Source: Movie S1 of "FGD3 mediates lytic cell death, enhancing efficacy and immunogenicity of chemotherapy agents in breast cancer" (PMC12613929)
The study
The authors grow human breast cancer cells with normal, raised or absent FGD3, treat them with the anticancer compound ErSO and other drugs, and test what FGD3 does in the cells' response.

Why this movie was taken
It is one of three matching movies, of MCF-7 cells (S1), MCF-7 cells overexpressing FGD3 (S2) and MCF-7 FGD3 knockout cells (S3). This file is most likely the unmodified MCF-7 cells, but no label in the frames confirms it. Cells were loaded for 1 h with 2.5 µM Fluo-4 AM, a calcium dye (green, brighter when calcium inside the cell is higher), then given 10 µM ErSO and placed at once in a small incubator for live imaging. ErSO is therefore already present in the first frame. Single panel, 31 frames, about 10 s apart; the printed clock runs from about 1 s to 5 min 1 s. Scale bar 65.8 µm.

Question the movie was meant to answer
Does calcium inside the cells change after ErSO is added, and if so, when and in which cells?

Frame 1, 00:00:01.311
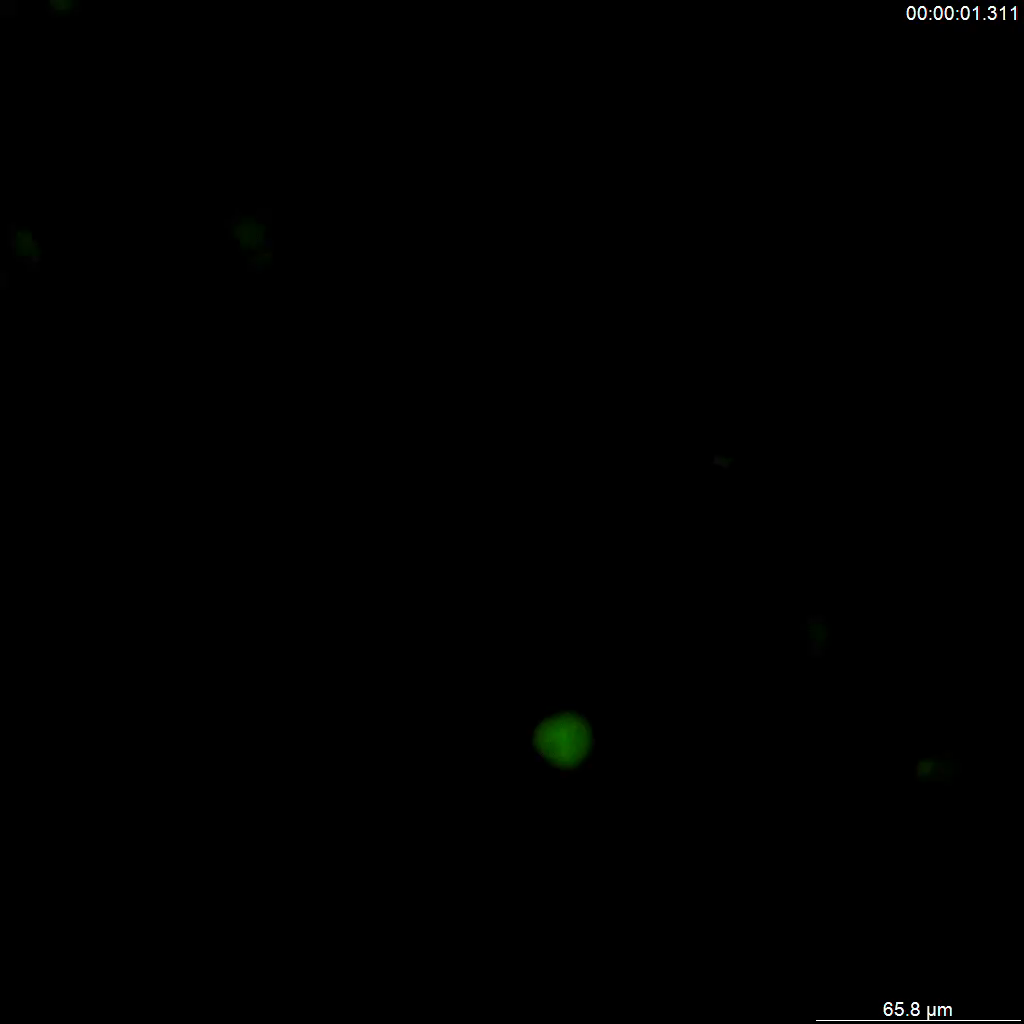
These are breast cancer cells of the oestrogen-receptor-positive MCF-7 line, loaded with Fluo-4. Their FGD3 status is not settled: the frames carry no label, and the file numbering leaves both the unmodified and the FGD3-overexpressing line possible. Esterases inside living cells trap the dye, which then brightens when it binds calcium. Resting cells generally hold cytosolic calcium near 100 nM: SERCA pumps fill the endoplasmic reticulum, and plasma-membrane pumps export the rest. In other work, oestrogen and, far more strongly, the related compound BHPI act through oestrogen receptor α to trigger the anticipatory unfolded protein response: phospholipase Cγ makes IP3, IP3 receptors open, and endoplasmic reticulum calcium flows into the cytosol (PMC6013567). ErSO also activates this response, and killing by ErSO needs the calcium-activated sodium channel TRPM4; a derivative doubles cell volume (measured at 2 h, PMC11869136). The movie tests the early calcium step.

ErSO is already present, but most visible cells still look near rest: only faint patches, smaller than whole cells, appear even after brightening, and any other cells sit below detection. One rounded cell, about 19 µm across, is much brighter throughout. It may already have high calcium, but Fluo-4 is a single-wavelength dye, so heavier loading or the greater thickness of a rounded, mitotic or stressed cell could also explain it. With no frame before the drug, its brightness cannot be credited to ErSO; the dim cells offer the better starting point for detecting a rise.

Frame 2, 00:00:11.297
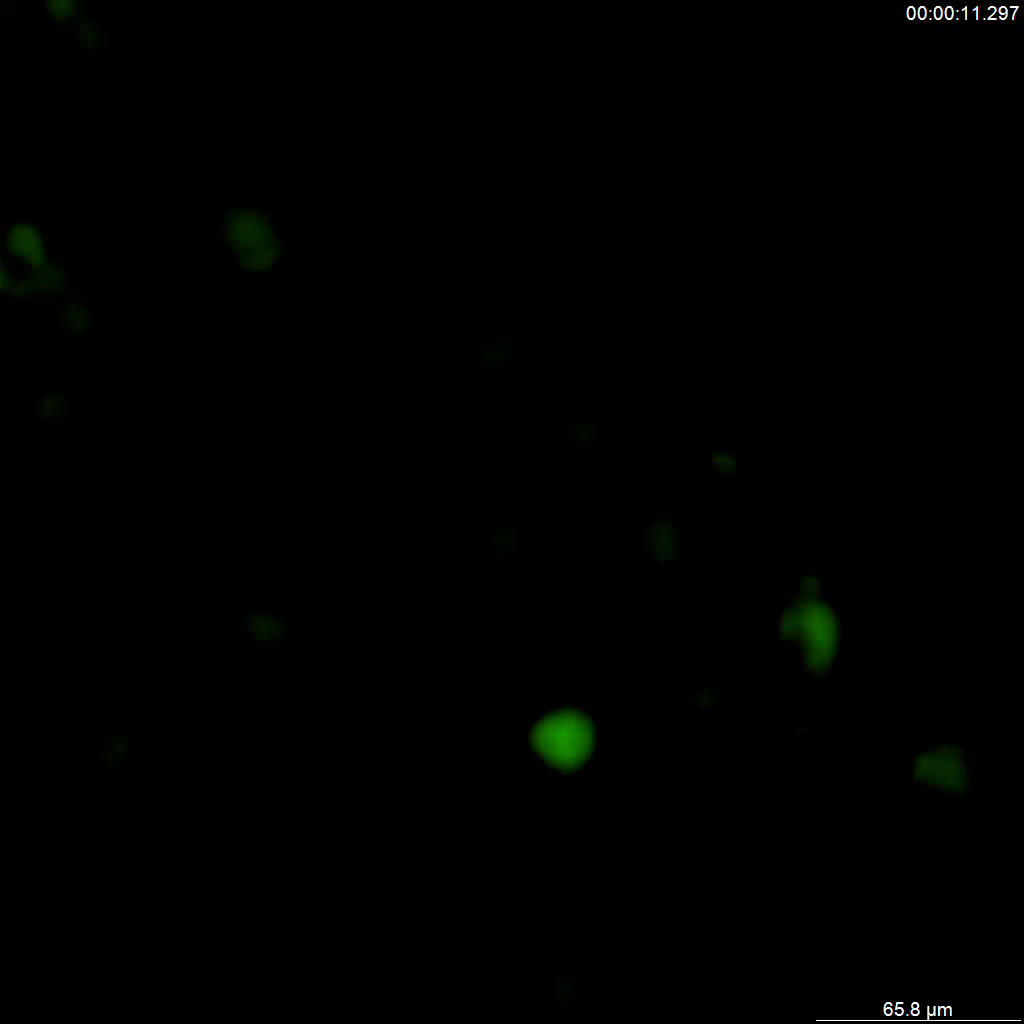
Cytosolic calcium is probably rising across the population within about 10 s, as expected if the endoplasmic reticulum releases calcium through IP3 receptors faster than SERCA and plasma-membrane pumps can clear it. Fluo-4 brightens in nearly every cell seen before, and several cells that were below detection now appear faintly. The former patches widen into larger cell bodies, so they were probably just the brightest parts of dim cells.

The responses are uneven. A kidney-shaped cell near the bright rounded one was among the faintest but now outshines all except that cell, suggesting an earlier or stronger release. The rounded cell also brightens, so its dye was not saturated.

A focus or illumination change could lift all cells together, but a uniform gain would not reorder them. The timing fits ErSO, though fluid addition can also trigger calcium release through ATP signalling, and Fluo-4 cannot separate store release from entry.

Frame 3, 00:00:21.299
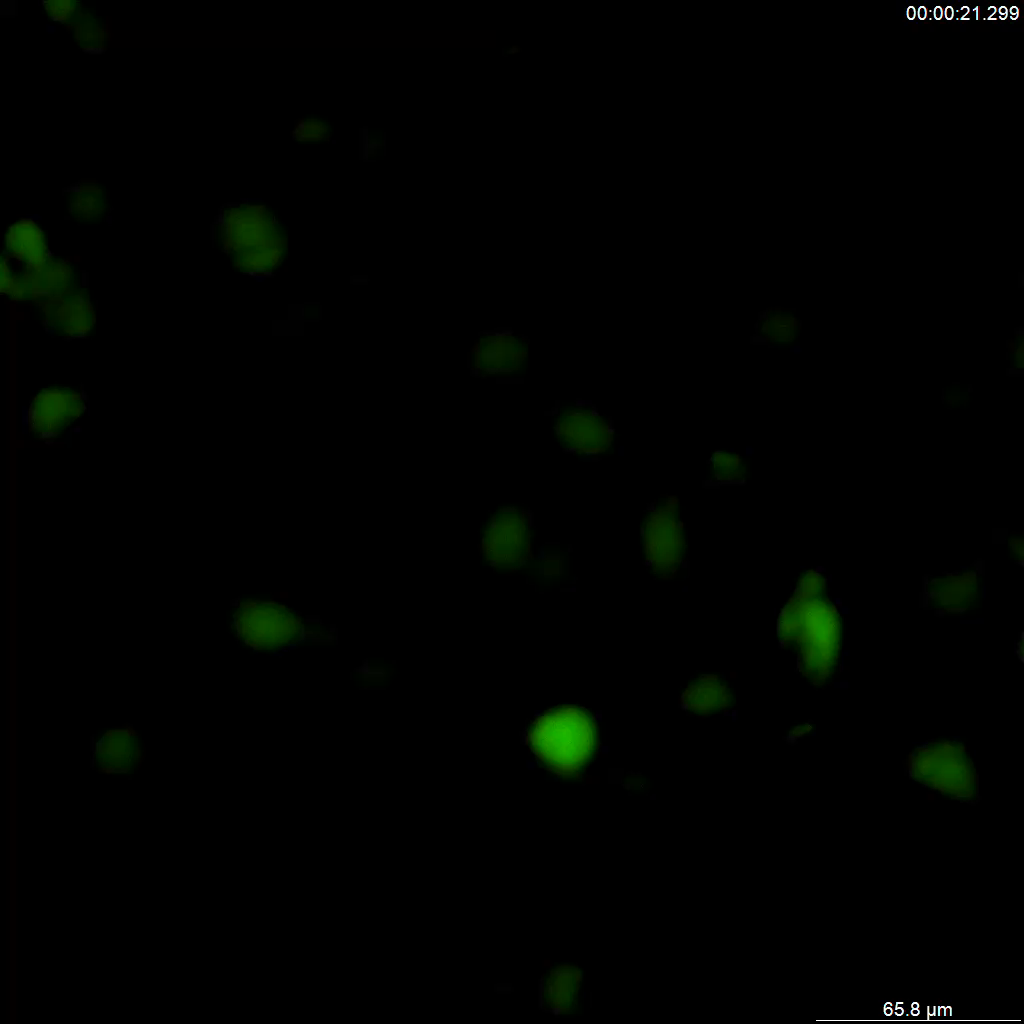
The calcium rise is now recruiting much of the population, so release or entry is still outpacing clearance by SERCA and the plasma-membrane pumps 20 s into the recording. Fluo-4 brightens in almost every cell already seen, and about ten more, widely separated, cross the detection limit. With no front passing from neighbour to neighbour, the cells are probably each responding to a stimulus in the shared medium, at their own delay, perhaps set by receptor level, IP3 sensitivity or store filling.

Timing differs clearly: several cells barely visible 10 s ago now fill out as whole bodies and outshine a small cell above the kidney-shaped one, whose signal has only about doubled. Those two early, bright cells, the kidney-shaped and the rounded one, keep rising too. The signal is diffuse across cell bodies, suggesting a global rise, though blur would hide local release sites. The apparent enlargement is mostly dim margins becoming detectable, so it is not evidence of swelling.

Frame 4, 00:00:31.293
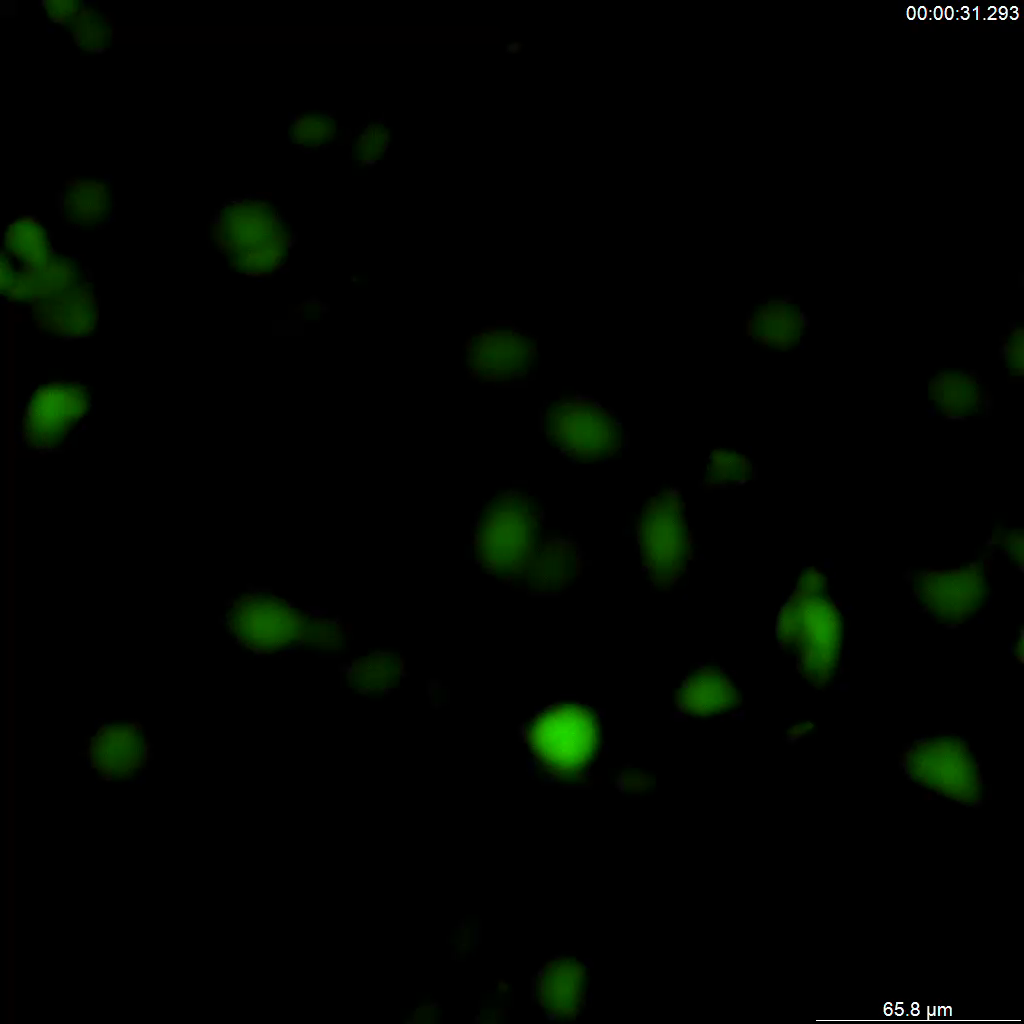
Calcium is still climbing across the population, but the cells are now at different phases of the response. Cells that began to respond in the last 10–20 s rise fastest: the cell just below the left-edge cluster and the triangular cell between the rounded and kidney-shaped cells each about double in Fluo-4. Newer responders follow, including one beside an already responding neighbour in the middle of the field, and the rounded cell still rises.

The early kidney-shaped cell, by contrast, has almost levelled off. Its calcium supply may now be matched by SERCA and plasma-membrane pumping, or its stores may be running down. Its dye could also be nearing saturation, because a cell with less dye reaches its ceiling at lower brightness. This plateau, beside neighbours that double, argues further against a uniform gain in illumination.

New responders still appear at scattered sites, favouring individual delays over a spreading wave. No cell has clearly begun to recover, so this looks like a sustained rise so far.

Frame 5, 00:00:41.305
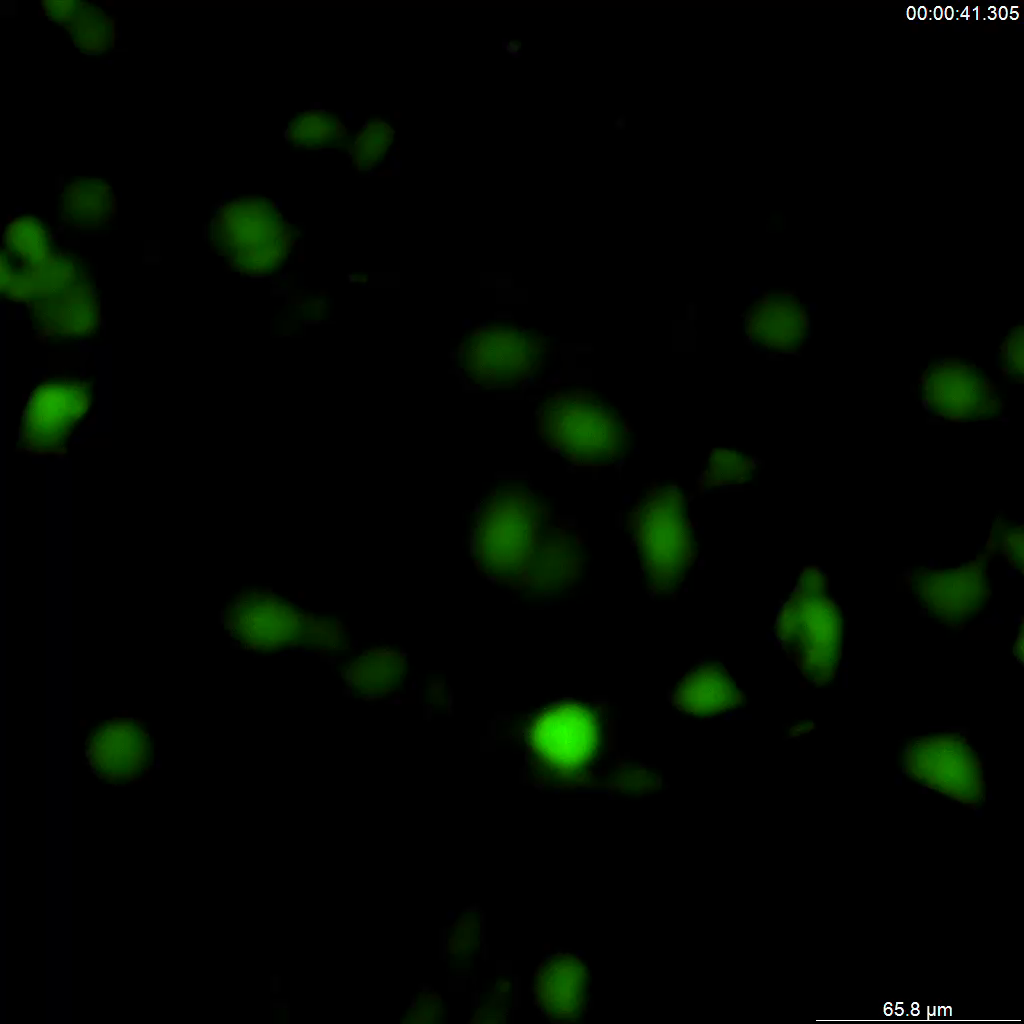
Calcium is still rising across most of the population at nearly its full pace, while a few early responders reach their ceiling. The kidney-shaped cell has stopped rising in its centre, and the cell left of the central pair and the angular cell near the right edge gain little, so SERCA and plasma-membrane pumps now roughly match supply there. Dye saturation would also hold the signal flat, and no real fall has yet appeared to rule it out.

Most other cells keep brightening. A cell near the right edge about doubles in Fluo-4, the cell just below the left-edge cluster and the elongated cell beside the central oval climb strongly, and faint cells near the bottom and beside the rounded cell become clearer, so individual delays now span tens of seconds. Thin margins and short processes also emerge around several cells, suggesting that raised calcium reaches the spread edges as well as the thick centres. These edges probably crossed the detection limit rather than grew, so swelling is still not shown. With nearly all cells rising or holding, the response is unlike a brief, synchronous spike.

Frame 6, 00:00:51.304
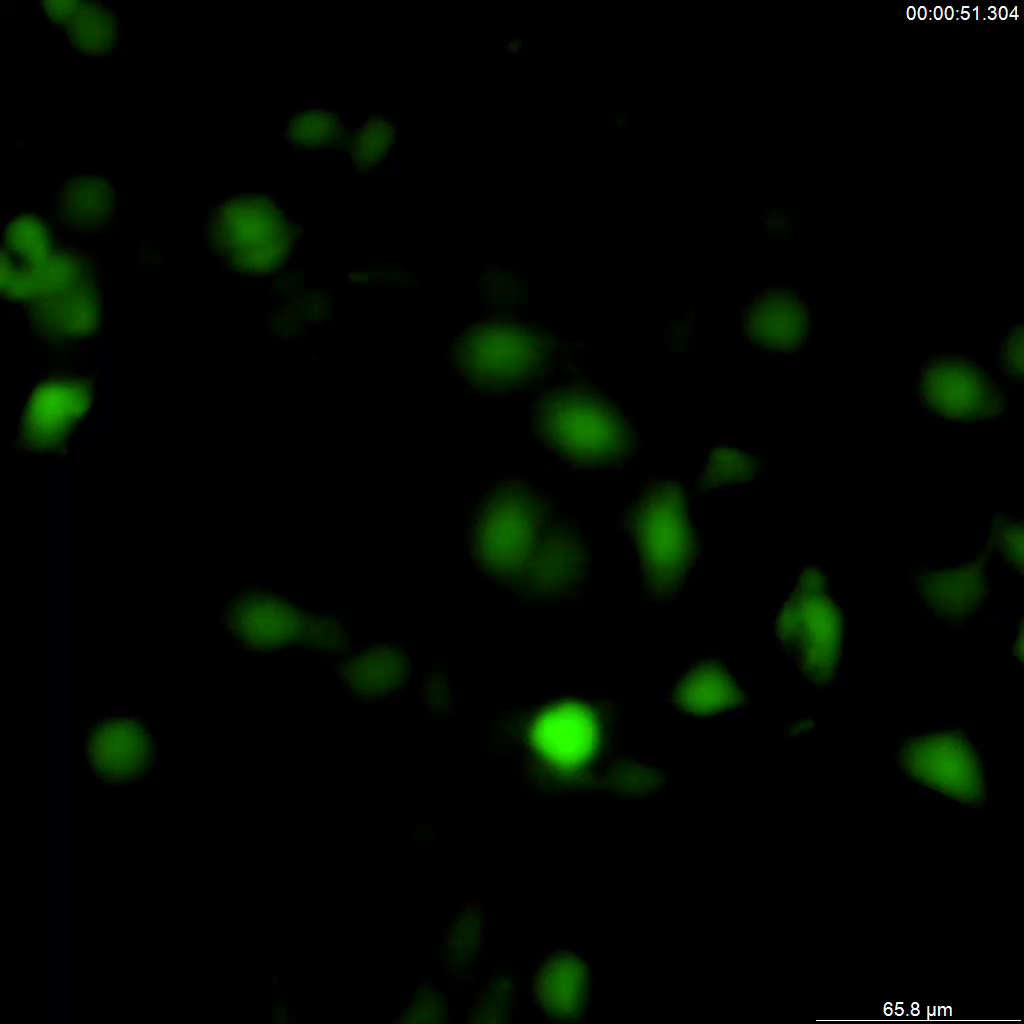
Calcium handling is now diverging from cell to cell: most cells are still rising, a minority hold a raised level, and two have begun to recover. The angular cell near the right edge, joined to its neighbour by a thin process, has dimmed in Fluo-4 by about a fifth, and the cell left of the central pair by about a tenth, while cells around them have not, so this is unlikely to be a lamp or whole-field focus change. SERCA and plasma-membrane pumps are probably outpacing release there, giving short transients, though one frame cannot exclude a local shape change.

The kidney-shaped cell and the central pair's left member hold their level, while the central oval, the cell above it and the upper-left clusters still climb. Very faint cells above the central pair and at other scattered sites emerge for the first time, extending the delays to about 50 s. Continued supply through IP3 receptors, or store-operated entry as stores empty, could sustain the raised calcium; Fluo-4 cannot tell which. The rounded cell's core has reached the recording's ceiling, hiding any further rise.

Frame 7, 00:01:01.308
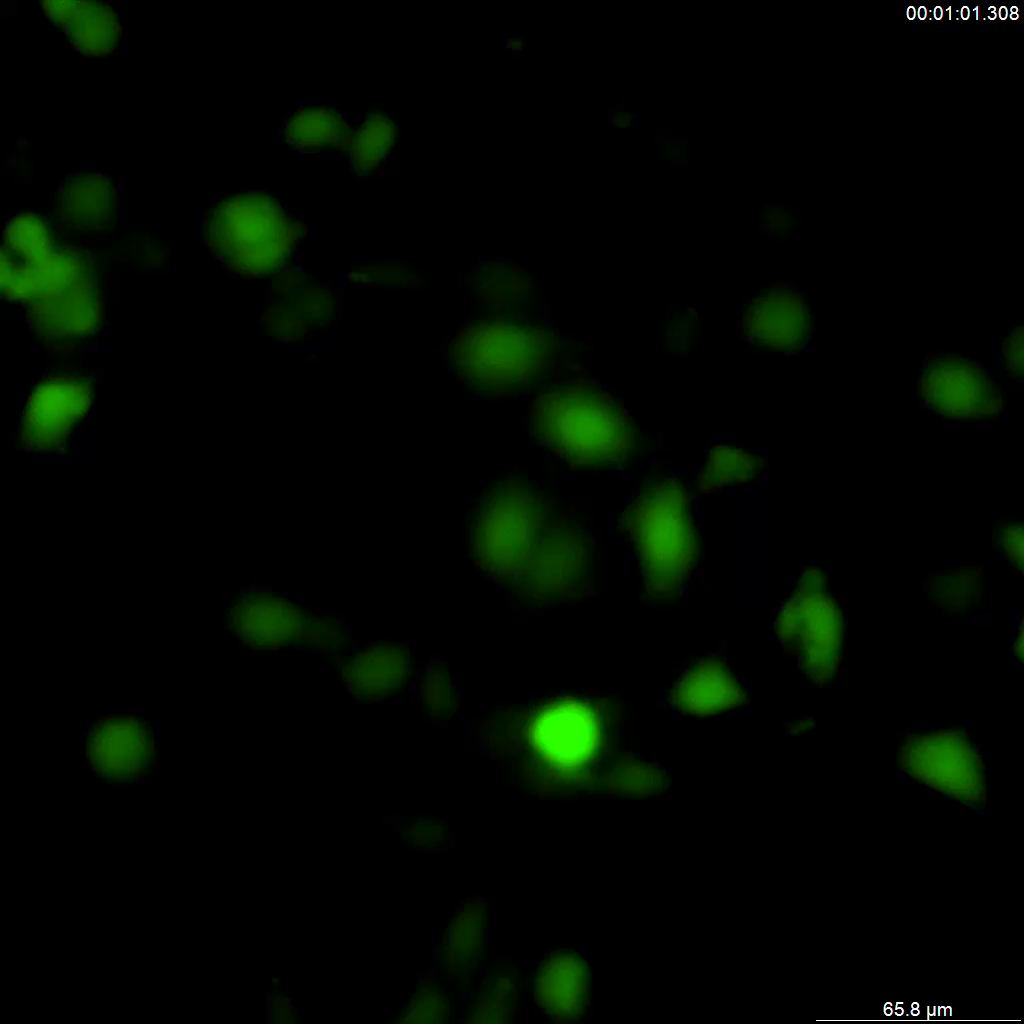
The angular cell near the right edge is now clearly ending its calcium rise. Its Fluo-4 signal has more than halved to a faint patch in 10 s, and the thin process toward its neighbour has faded with it. SERCA and plasma-membrane pumps are probably clearing calcium after release stopped, making this a transient of a few tens of seconds. A sudden membrane leak letting dye escape could look the same; a later second rise would argue against that. The neighbour stays bright, so any calcium shared between the two is too weak to keep them in step.

Other early responders are also past their peak: the cell left of the central pair continues to fall, and the kidney-shaped cell and the cell just below the left-edge cluster dim slightly. More cells are still rising, however, including the upper-left clusters, the central oval and its elongated neighbour. The cell above the central pair and another below and left of the rounded cell become clearer, extending delays to about a minute. No cell clearly swells or lyses.

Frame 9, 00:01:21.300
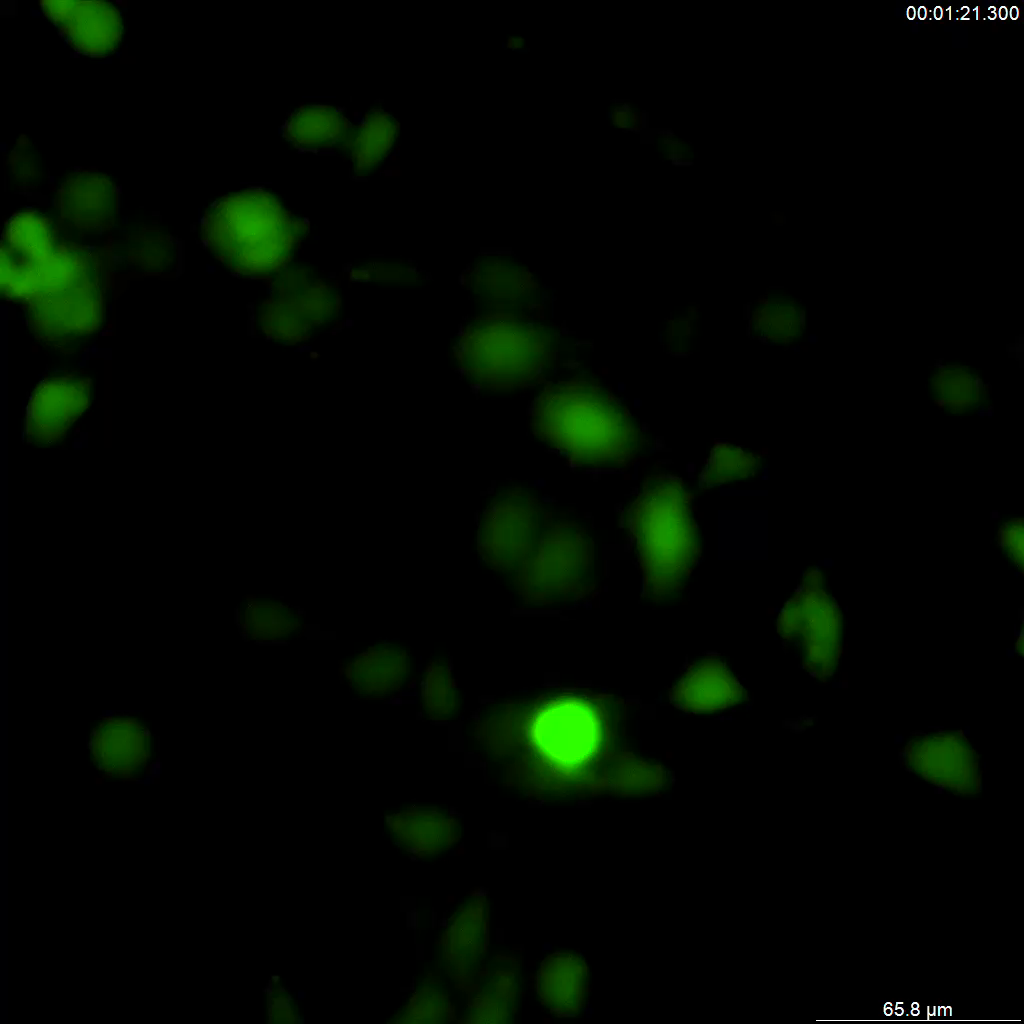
Calcium clearance is now overtaking supply in a growing subset of cells, so the angular cell was among the first of many to recover. That cell has dropped below detection, and within 20 s Fluo-4 falls markedly in two cells toward the right edge, in the cell left of the central pair and in that pair's left member. The large cell at lower right, the kidney-shaped cell and the cell just below the left-edge cluster each lose a quarter or more. Falling IP3 or depleted stores probably let SERCA and plasma-membrane pumps win. The apparent shrinkage is mostly dim margins dropping below detection.

The pair's right member holds its signal while its partner dims, so bleaching or a lamp change cannot explain the fall; dye leakage remains possible. The rise is not over elsewhere: the upper-left clusters and the cell at the top-left edge keep brightening, the cell below and left of the rounded one fills out as a whole body, and elongated cells at the bottom strengthen. The central oval and its elongated neighbour stay near their maximum. Transient durations vary from cell to cell, as do delays.

